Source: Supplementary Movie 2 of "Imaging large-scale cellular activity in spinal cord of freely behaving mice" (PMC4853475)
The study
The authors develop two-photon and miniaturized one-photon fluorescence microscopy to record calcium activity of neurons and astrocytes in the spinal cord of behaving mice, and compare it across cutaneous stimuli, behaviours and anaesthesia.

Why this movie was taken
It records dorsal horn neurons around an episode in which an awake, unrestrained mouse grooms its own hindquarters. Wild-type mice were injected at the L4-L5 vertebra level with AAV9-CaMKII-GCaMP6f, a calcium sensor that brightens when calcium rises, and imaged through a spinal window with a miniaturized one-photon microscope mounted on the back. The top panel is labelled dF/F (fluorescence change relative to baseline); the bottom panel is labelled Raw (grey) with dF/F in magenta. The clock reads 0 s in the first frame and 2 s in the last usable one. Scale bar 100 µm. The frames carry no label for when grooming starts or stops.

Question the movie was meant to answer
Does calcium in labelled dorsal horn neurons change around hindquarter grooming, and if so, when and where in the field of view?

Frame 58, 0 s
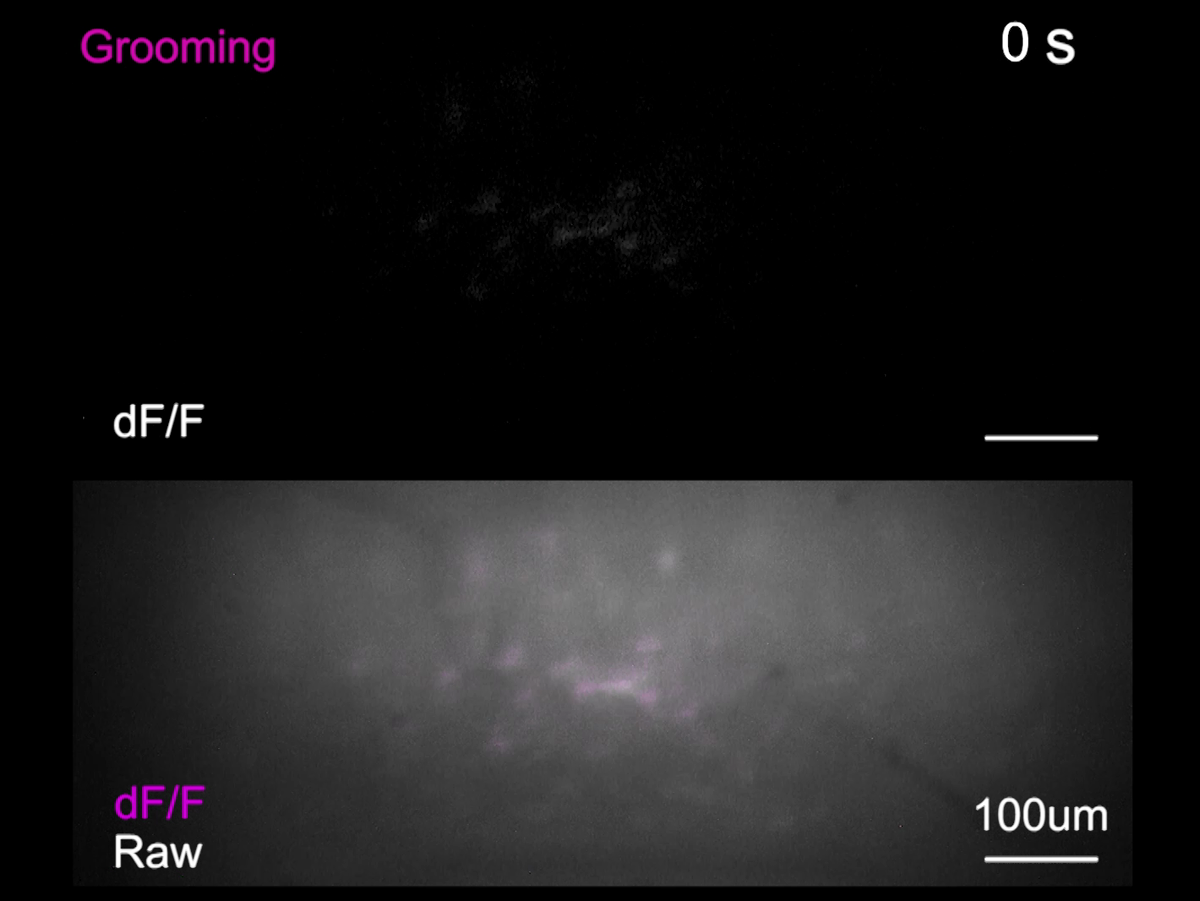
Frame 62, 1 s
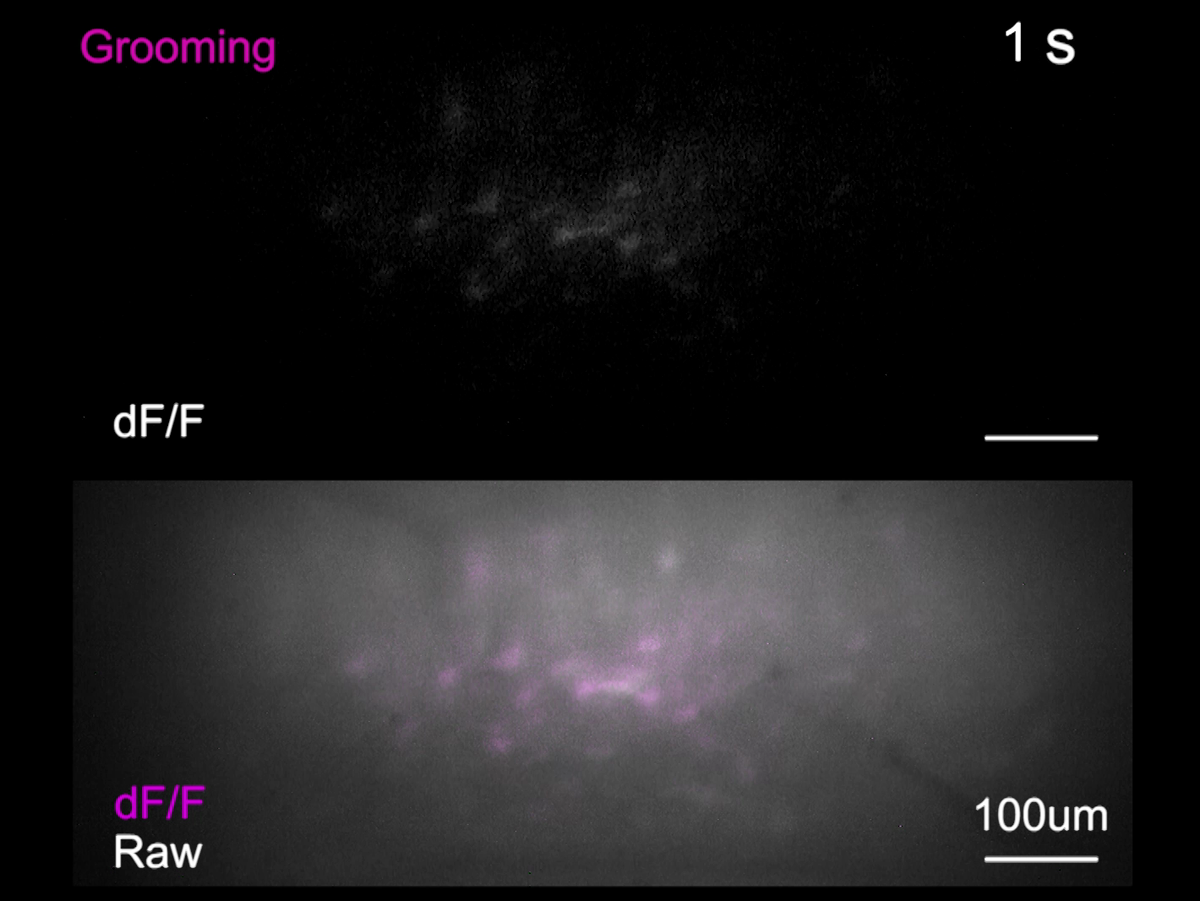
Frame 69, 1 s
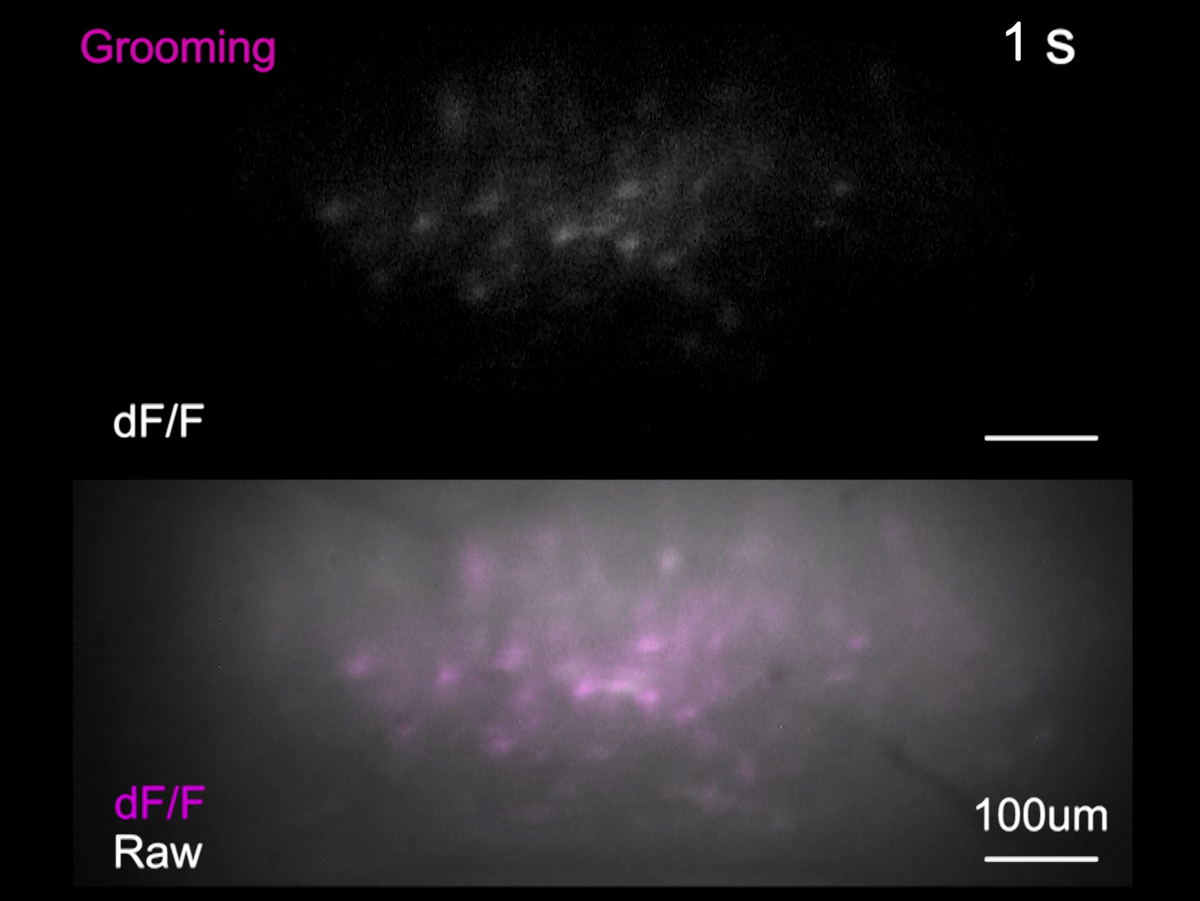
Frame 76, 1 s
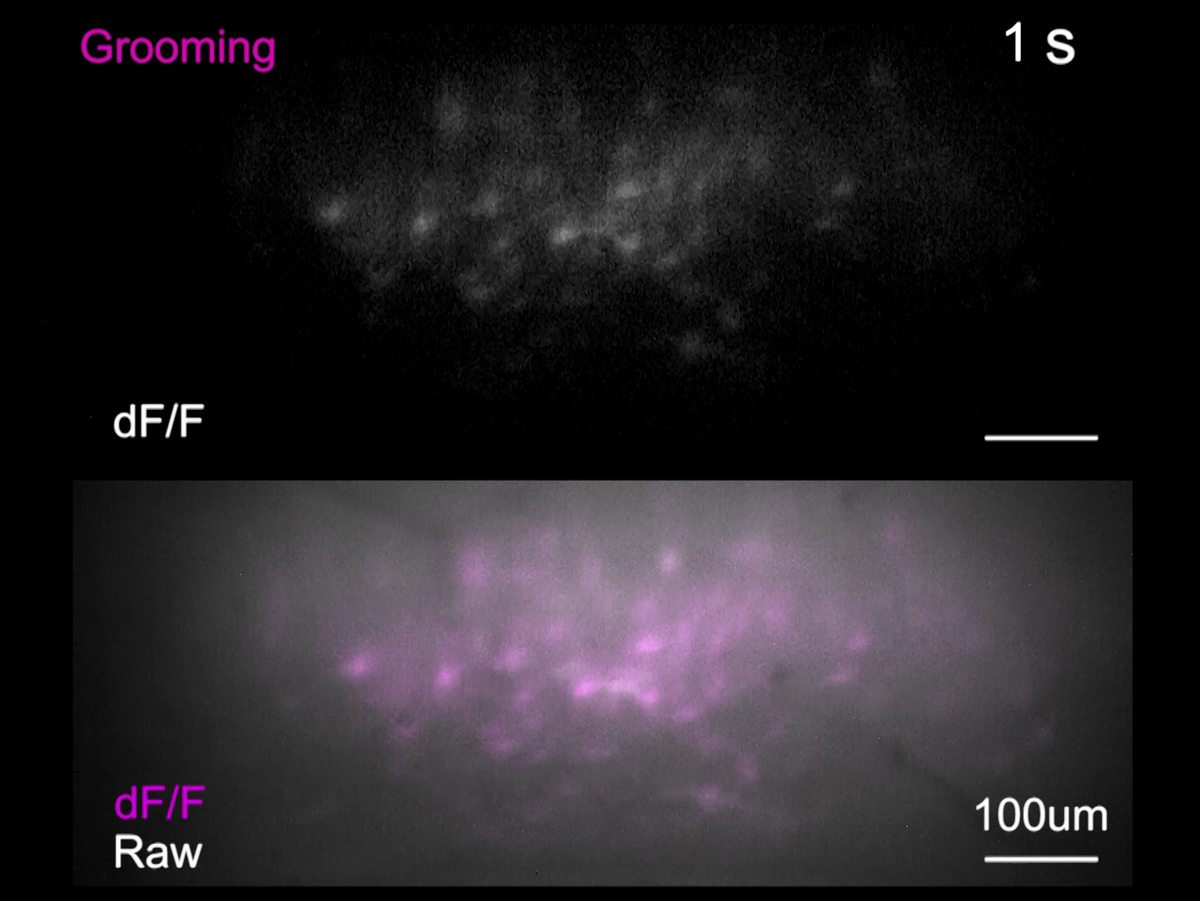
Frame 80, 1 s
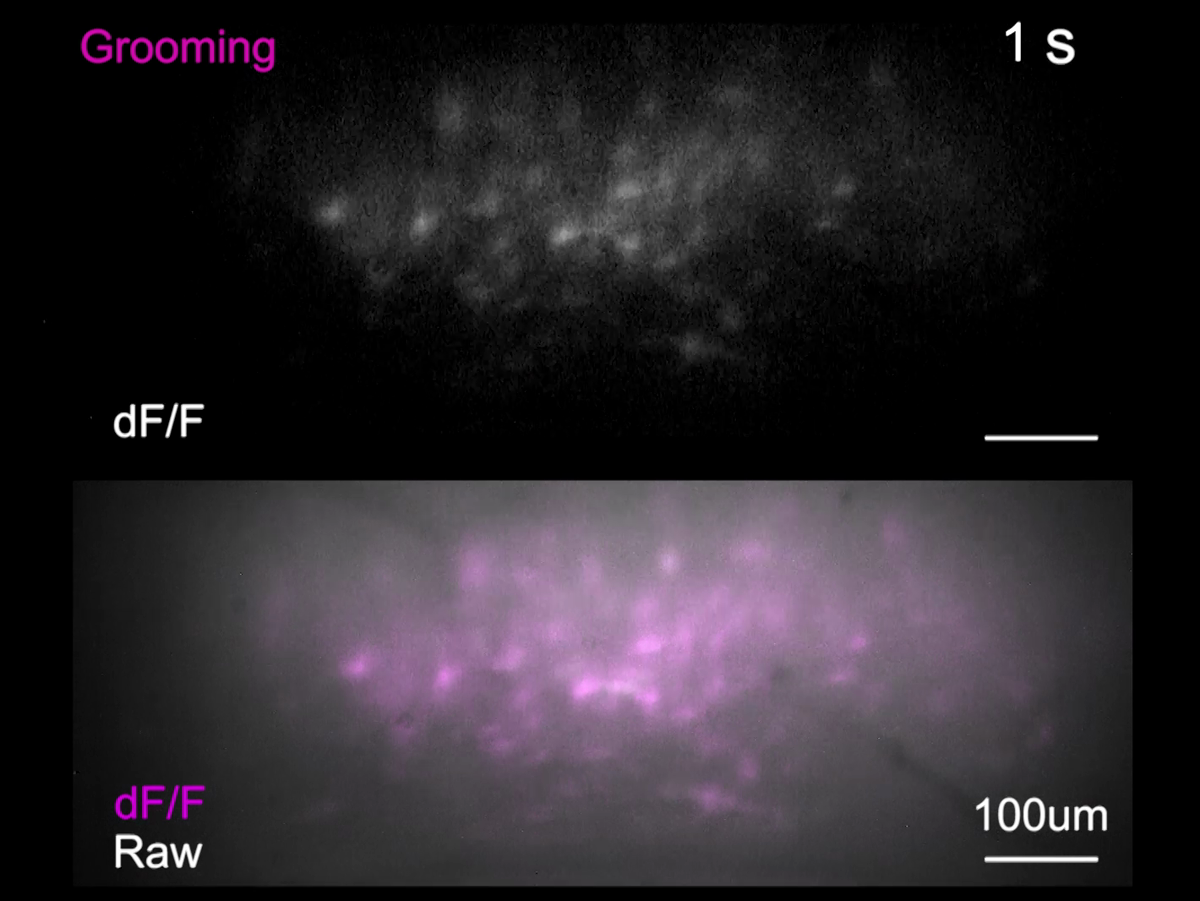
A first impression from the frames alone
The active ensemble changes within one grooming bout of under a second. Frames show that the spots below the elongated structure stand out by frames 57-70, then lose contrast and are among the first to fade. Other somata, notably one above the near end and one farther up on the far-end side, are weak or indistinct in frames 61-74. They become discrete around frames 85-100 and are still distinct at frames 119-126. A single shared drive with one decay rate would preserve rank order, so this reordering suggests sequential recruitment. Inference: contact moving over a somatotopic map, different phases of the limb movement, or fast- and slow-adapting cell types. Late contrast could partly be unmasking as the haze drains, but that does not explain why the early spots lost rank.

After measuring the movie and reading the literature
Spinal neurons peak at different times during grooming
In one short grooming bout, about ten of 54 spinal cord spots brightened late and one clear cell was already fading as they rose; a pinch under anaesthesia also shuffles the order, so cells that respond at different speeds are a likelier cause than touch sweeping across a body map, though one bout cannot settle it.

What cannot be tested comes first: this is one grooming bout in one mouse, with no record of skin contact and no receptive fields. Whether the order repeats, and what causes it, is unknown.

What is seen is a mostly shared event with some cells out of step. One time course carries 94% of the variance over 66 spots. In the raw channel, 10 of 54 spots are later than that shared shape by more than three noise deviations and 2 are earlier, one of them near noise; the dF/F panel agrees for all 12, and the other 42 do not depart. Brightness rank is stable between adjacent windows (0.92-0.96) but 0.53 between rise and fall in raw and 0.49 in dF/F. A single shared shape plus noise would give 0.82, range 0.70-0.89. So the reordering is real.

The first reader's late somata, above the near end and up the far diagonal, are confirmed. The early half shrinks to one clear cell, below-left, which has halved by raw frame 78 as the late cells reach half height. The two spots directly below the far end are mixed: they fall in raw only as much as everyone does, and stay bright in dF/F while losing rank there. Haze, clipping, motion and focus do not explain the whole pattern, though a local depth change at the early cell is possible and some raw traces drift.

The cause is inferred. A lag added to the population signal describes 8 of the 10 late spots and beats a pure delay in 8 of 10, often narrowly. Against this, 11 of the 17 poorly fitted traces are explained by neither, including the clear early cell. There is no gradient across the field, although neighbours are weakly alike. Neurons in Movie 1, under a tail pinch and anaesthesia, also lose rank (0.55 in 38 cells; 0.24-0.48 in 27 unsaturated cells, with a wide interval). Reordering therefore does not appear to need grooming. Differing response speeds are favoured at about 0.50, moving contact at 0.25.

The paper plots three grooming neurons with different decays (Fig. 4g) and states distinct kinetics for two pinch neurons (Supplementary Fig. 6); it does not analyse order within a bout. PMC4123881 also notes decay differences between dorsal horn cells. What is left as new is the count and rank test in one bout. Repeating it over the authors' 14 grooming events would decide whether the order is fixed.

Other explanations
1. Sequential recruitment by moving contact or limb phase over a body map: about 0.25. For: pure delay beats lag in 2 of 10 late spots and nearly ties in others; k13 falls while others rise; neighbours are weakly alike in timing (Moran 0.21, permutation p 0.01, possibly haze crosstalk). Against: no planar gradient; pinch reorders cells too. A patchy map is not excluded.
2. Separate inputs (touch, proprioceptive, descending) arriving at different times: about 0.15. For: 11 of 54 traces fit neither lag nor delay; the paper says grooming may involve several modalities. No test here.
3. Unmasking by draining haze, clipping or overlay as the whole cause: about 0.05. Against: raw, locally subtracted traces keep the order and all 12 departures agree across panels. It does make late cells look more abrupt.
4. Focus or lateral motion as the whole cause: about 0.05. Against: small shifts, steady vessel contrast. A local depth change at k13 cannot be excluded; the paper reports non-uniform displacement during grooming.

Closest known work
NEAREST: PMC4853475 (source, opened): same field and event type, cell-specific pinch kinetics stated and differing grooming decays plotted. Left as new: a count and rank test of early and late cells within one grooming bout.
PMC4123881 (passages opened): 'some differences in the decay kinetics of the calcium transients' between responsive dorsal horn neurons to pinch, brush and heat; differs by 0.43 s frames, no grooming.
PMC10030868 (passages opened): Tac1 neurons in behaving mice; population transient 3.29 s versus 2.20 s per region, 'indicating signal propagation within and across laminae'; noxious pinch, no grooming.
PMC5236062 (passages opened): phasic, delayed and tonic firing in touch-zone interneurons; slices, a possible mechanism only.
PMC8374708 (passages opened): no brush response in lamina I projection neurons; adaptation to cold.

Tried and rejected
Registration in a check gave zero shift because fixed labels were included; redone in a check. Frame-noise test for repeated frames was inconclusive, so the true acquisition rate is unknown. Absolute green level was not used because overlay scaling shifts at the peak. A check failed on array size; rerun as a check. k23, k24 and k38 look very early in dF/F but are dim (14-15 units) with raw near noise. First Movie 1 analysis had poor thresholds and shifts; redone in checks. An 'early group' is rejected as a description: only 1 clear cell passes the population-relative test, and k17 does not. The earlier wording that lags describe late cells 'almost completely' is narrowed to 8 of 10. Searches 24-27, 29 and 37 found no paper on ordered dorsal horn activity in grooming (openly licensed text only).

